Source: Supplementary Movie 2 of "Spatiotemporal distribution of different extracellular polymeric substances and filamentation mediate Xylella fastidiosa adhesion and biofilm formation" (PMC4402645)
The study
The authors use several kinds of microscopy and spectroscopy to follow, at single-cell resolution, how the plant-pathogenic bacterium Xylella fastidiosa attaches to surfaces and builds biofilms in culture, and what the extracellular substances it secretes do at each stage.

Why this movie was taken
It belongs to the part of the study on how cells come together in groups. It is a wide-field epifluorescence recording of a bacterial cluster. The cells are the GFP-expressing strain 11399, grown in PW broth at 28°C; the general methods describe glass-bottom wells or cover glasses and a 100x oil objective. Green is soluble GFP made by the bacteria, so it mainly shows the cell bodies; no separate stain for secreted material is mentioned for this movie. There is one panel. Being wide-field, the image includes blurred light from cells above or below focus. Growth time, frame interval, total duration and scale are not stated, and no clock or scale bar is visible in the frames.

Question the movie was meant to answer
How are the bacteria in a cluster arranged, and how do they contact one another?

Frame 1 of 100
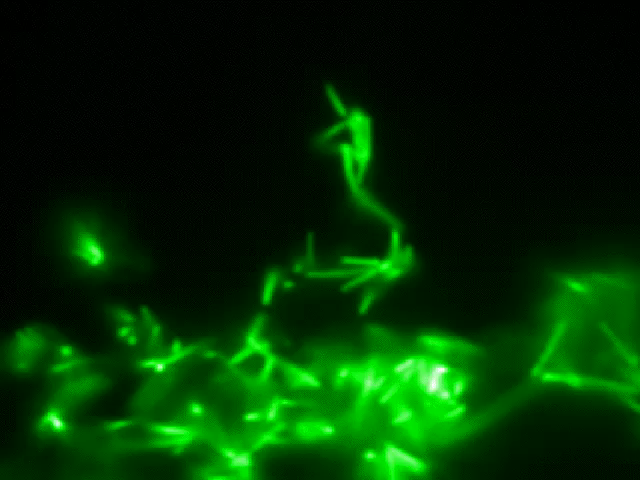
Xylella fastidiosa has built an open, three-dimensional cluster here, in which a crowded mass of rods sends out sparse chains of cells into the surrounding broth. Soluble GFP fills the cytoplasm and reports the cell bodies, so pili, adhesins and secreted polymer are invisible. In the plant this bacterium colonizes xylem vessels, where it must hold on against sap flow. Other work shows that it has no flagella, carries short type I and longer type IV pili at one pole, and uses surface adhesins and extracellular polysaccharide to stick to surfaces and to other cells.

Many of the resolvable contacts involve cell ends. Several rods converge by their tips on a bright hub in the outlying chain, others meet in a Y where the chain nears the main mass, and rods at the far side join at angles. Polar adhesion would probably produce this loose framework, whereas lateral adhesion would favour parallel bundles, as perhaps in the thicker outer clump. A long, curved strand links hub and clump; it could be a filamentous cell or rods joined end to end. Dark gaps in the chain may be spanned by unlabelled material or out-of-focus cells. Later frames can test whether linked cells move together or pivot at their contacts.

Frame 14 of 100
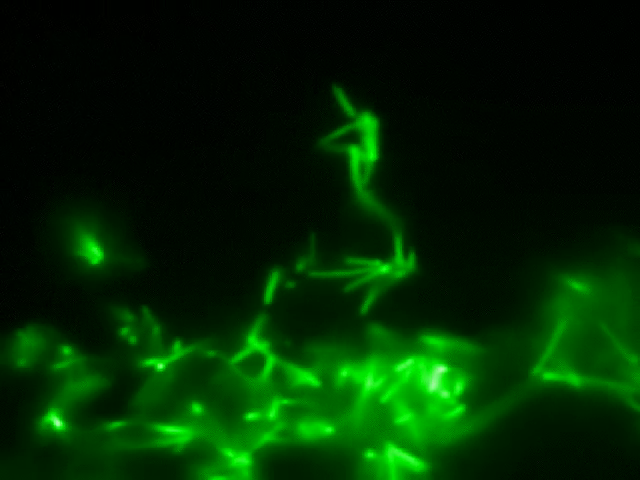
The cluster behaves as a flexible network anchored in its crowded base: the free arm sways while its cells stay linked. The outer clump rocks by about a quarter of a cell length relative to the nearly stationary main mass, out, back and out again, ending displaced away from the hub's fan of rods. The clump's rods keep their order as they travel together, so their contacts hold. Partway through, its angled pair and free-end rod fade while one straight cell stands out along its side; by frame 14 they have sharpened again and the side looks thick. The clump therefore tilts through focus and back, and its thick side is probably overlapping rods. The short rods at the hub also sharpen, more likely by tilting than by new attachment.

At the far side, a rod lying along the group's outer margin swings outward into the broth and blurs toward the edge of view, while the angled rods below stay put. It moves further than the clump does, so that margin is also loosely held. Because these cells lack flagella and the clump's motion reverses, thermal jostling or slight broth currents probably drive it; pilus retraction is possible but not shown. The bending strand shows compliance, but could still be one filament or several joined cells.

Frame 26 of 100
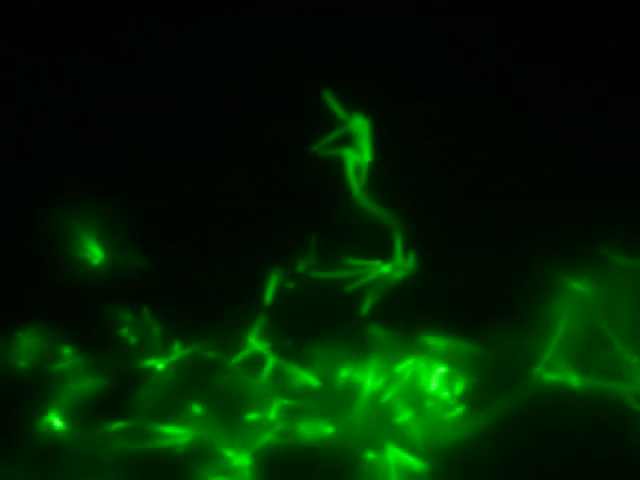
The outer clump keeps swaying on a flexible tether, and no contact visibly forms or breaks. It jumps quickly from its frame 14 position toward the side where the hub's fan of rods points, drifts back almost all the way, then moves fanward again. Its rods, including the angled pair that meets tip to tip and the rod projecting from the free end, keep their arrangement as they travel, so this clump moves almost as a rigid unit.

The hub and its fan only jitter, by about a tenth of a cell length, and the short upright segment on the hub stays in place. The displacement is therefore taken up mainly along the curved strand above, growing from its base to its tip, rather than by pivoting at the hub. This fits a firm hub attachment, probably by adhesins, pili or unlabelled polymer. Repeated reversals favour passive jostling over sustained pilus retraction.

At the far group, the margin rod reaches about one cell length from its starting place, slips in and out at the edge of view, and swings back inward by frame 26. It looks like the rod that lay on the margin earlier, so this is a loosely held cell moving on an attachment out of sight, not a new cell joining.

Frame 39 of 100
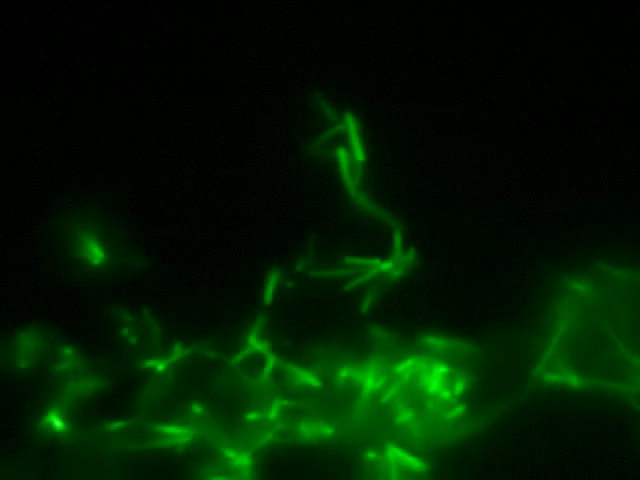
The outer clump again tilts or twists on its tether, as well as swaying in the plane of view, and its cells stay linked. It holds position at first, then shifts quickly toward the side where the hub's fan points, recoils slightly and stays there. Over the same interval, its angled pair and free-end rod gradually fade and blur while the rod opposite them sharpens. Such selective changes fit rotation through focus better than bleaching or loss of cells.

The tilt again separates the clump's thick side into overlapping rods: one straight cell stands out, with the curved strand's upper end beside its lower end. This suggests a staggered, side-by-side junction, though a depth gap could remain.

The rod on the far group's outer margin continues inward and makes a quick step at about the same time as the clump's shift, while the hub and main mass stay put. A shared pulse in the broth could displace both free parts, but coincidence is likelier, because over the earlier frames the rod and clump moved with no consistent relation.

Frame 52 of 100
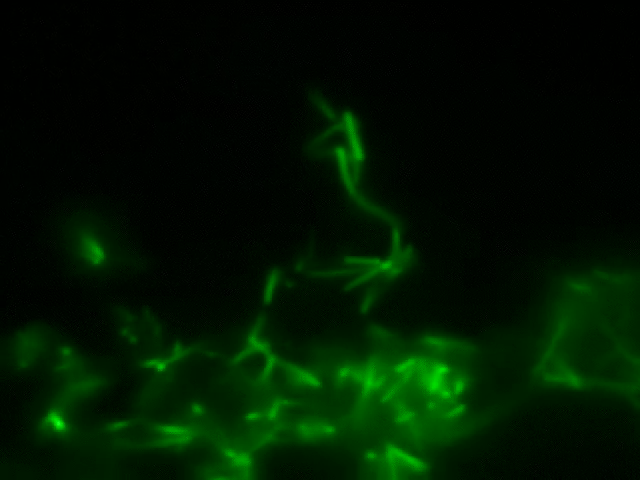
The outer clump completes another reversible sway without losing a cell, so its tether bends and recovers. It moves in jerks away from the side where the hub's fan points, lingers there, then drops back almost to its frame 39 position. The hub stays put, and the strand takes up the displacement. This round trip favours passive jostling of an elastic link over net pulling by pili. The angled pair and free-end rod become clearer during the outward swing and fade again on return, though the free-end rod ends slightly sharper than at frame 39, supporting the earlier reading of tilt through focus.

At its upper end, the strand looks forked: a bright limb lies beside the straight cell, and a fainter one reaches toward that cell's lower tip. The two limbs stay together as the clump moves, suggesting at least two overlapping cell bodies there, probably held by lateral as well as polar contacts.

The far group's outer margin wavers and its angled rods blur, probably as that looser region tilts. By now cells across the cluster have dimmed to about half their starting signal at broadly similar rates, which fits photobleaching.

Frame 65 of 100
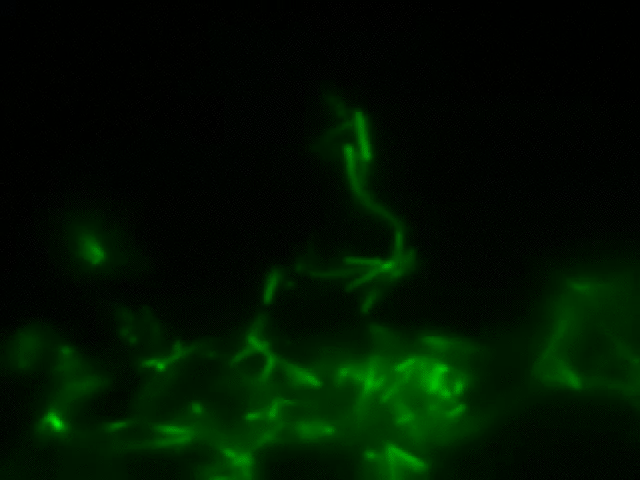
The tethered clump now bends through depth as well as sideways, and its contacts hold. It swings away from the side where the hub's fan points, swings back, then swings out again and ends displaced that way. Early in the second outward swing, the straight cell and upper strand blur together while the hub's fan stays fairly sharp, then both refocus. A focus drift should have blurred the hub too, so the clump probably left the focal plane and returned, pivoting on a flexible strand with a steadier base.

The straight cell and the strand's forked upper end keep their offset through this excursion, which supports a real junction rather than chance overlap; unlabelled polymer or adhesins could bridge the gap. The free-end rod and angled pair finish fainter than the straight cell, so the clump seems to have come back tilted.

The far group's angled rods and outer margin also lose definition, probably through tilt or movement in depth. Repeated reversals still favour passive jostling, and no cell visibly joins or leaves.

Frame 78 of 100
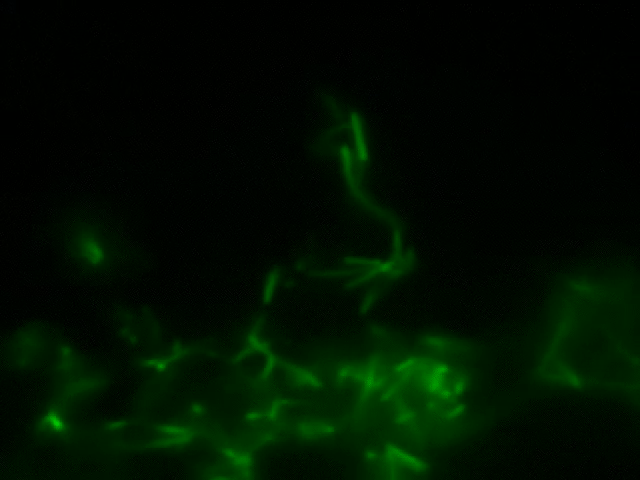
The outer clump keeps swinging elastically over this interval, with no net pull. It moves back toward the side where the hub's fan points by about a sixth of a cell length, then makes two smaller outward swings with a return between them, and ends only slightly fanward of its frame 65 position. The straight cell and the strand's forked end keep their offset throughout, and no cell visibly joins, leaves or changes partners. Smaller and larger excursions of the same tether fit passive jostling better than steady pilus-driven pulling.

The hub's fan, the chain's short upright rod and the Y junction hold their angles and spacing, including across the dark gaps. The hub may be steady because it is supported along two routes: the chain to the Y junction, and the rod below the hub, which points toward a blurred cell on the main mass. Continuity along the second route is unproven, but unlabelled polymer or out-of-focus cells could complete it.

Cells dim throughout the cluster while keeping their positions, which strengthens the photobleaching reading over loss of GFP or cells.

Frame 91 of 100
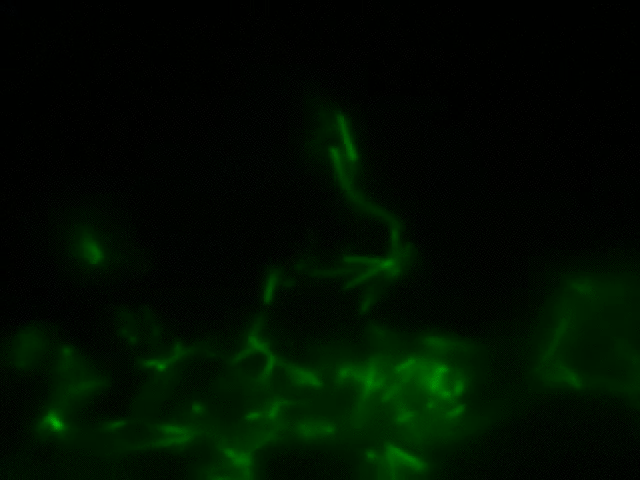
The outer clump swings further toward the side where the hub's fan points, its cells still linked. It first flicks outward and back, pauses, then shifts fanward in quick steps late in the interval, and slips back slightly at the end, as expected of an elastic tether jostled by the broth. It is now further fanward than at any earlier point, so the reversals ride on a net displacement, whose cause the movie does not show. The straight cell and the strand's forked end keep their overlap, so that junction travels as a unit.

The strand's lower part lies flatter as the clump goes fanward, so the existing bend where it meets the short upright segment on the hub is pronounced; similar bends came with earlier fanward swings, so the joint is flexing rather than newly kinking. The upright segment is abruptly brighter than the strand it meets. This could be a compliant end-to-end contact between separate cells, although one flexible filament dipping out of focus could look the same.

The angled pair and free-end rod fade almost completely, while the straight cell stays sharp; tilt probably adds to bleaching. The hub's fan and the Y junction hold their places, but the hub's outer side blurs, so the base may rotate slightly in depth.

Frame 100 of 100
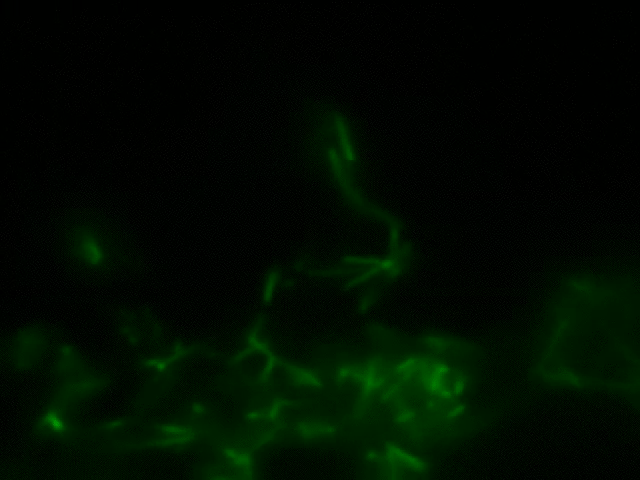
The cluster ends the recording with its cell contacts intact and its outer clump still moving on an elastic tether. The clump first drifts slightly away from the side where the hub's fan points, then swings back more quickly and ends a little beyond its frame 91 position. The straight cell and the strand's upper end keep their offset throughout. Both soften at the end while the hub's fan stays fairly crisp, so the clump has probably tilted or moved in depth again, on top of the general bleaching.

The hub, Y junction and main mass hold their arrangement, and the elbow at the strand's base remains bent. Over the whole movie, no cell visibly joins or leaves. The cluster is therefore an open framework with many tip contacts and at least one apparent side-by-side overlap, flexible along the strand but steadier at the hub. Adhesins, pili or polymer probably hold these junctions, but soluble GFP cannot show which, nor settle whether the strand is one filament or joined cells.

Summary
The *Xylella fastidiosa* cells form an open framework: a crowded, nearly stationary mass supports a Y junction, a sparse chain and a hub of rods, and a long curved strand carries an outer clump into the broth. The clump sways on this strand, over a range of nearly half a cell length, while its cells stay linked. Between frames 1 and 14 it rocks, tilts through focus and returns; by frame 26 it has swung back and forth. Between frames 26 and 39 it moves toward the fan side and tilts again, separating a straight cell beside the strand's upper end. It makes a round trip by frame 52, an excursion in depth by frame 65 and further swings by frame 78, and ends furthest toward the fan side at frames 91–100. The hub only jitters and the main mass barely moves. Repeated reversals suggest passive jostling by heat or broth currents against elastic links, although the net shift is unexplained. A rod on the far group's margin swings about one cell length outward and back between frames 3 and 52. No cell visibly joins or leaves, although fading and tilt hide some rods. Dimming to roughly a quarter of the starting signal fits photobleaching. Elapsed time and growth stage are unknown.

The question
The movie answers partly. The cells are arranged as a loose network, with many contacts at or near their ends: rods converge on the hub and meet at the Y junction in frames 1–100, and an angled pair meets tip to tip in frame 26. At least one contact looks like a staggered, side-by-side overlap, clearest in frames 52 and 78; it keeps its offset while the clump moves, which supports a real link. Joint movement, rather than proximity alone, is the best evidence for contact. Wide-field blur leaves other contacts ambiguous in the dense mass, and soluble GFP cannot show the adhesins, pili or polymer that may join cells.

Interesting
First, the strand bends while the hub stays steady, flattening near its base whenever the clump swings fanward. It is about two and a half times as long as the straight cell beside it, without a clear break. Later work on this strain found cells elongated up to tenfold that connect neighbouring clusters (PMC8651647), so a filamentous cell is plausible, but joined rods are not excluded. I am confident of the bending, not of its cause. Membrane and DNA stains would reveal septa, and optical tweezers could measure stiffness.

Second, some cells hold position without a visible link. The chain's rod beside a dark gap and a blurred, isolated group away from the main mass stay put in frames 1–100. In the study's recording of a lone cell held by one pole, that cell swings through wide angles, so these steady rods are probably held at more than one point. Unlabelled polymer could hold them, but so could the glass or unseen cells; I have low confidence in polymer. Confocal stacks with a polysaccharide stain, then enzyme treatment, would test this.

Third, the far group's margin rod makes larger swings than the clump. The two step together between frames 26 and 39, but over frames 1–60 their frame-to-frame movements show no relation, so separate jostling is likelier than shared flow or a mechanical link. Tracer beads and correlated tracking during controlled flow could distinguish these.

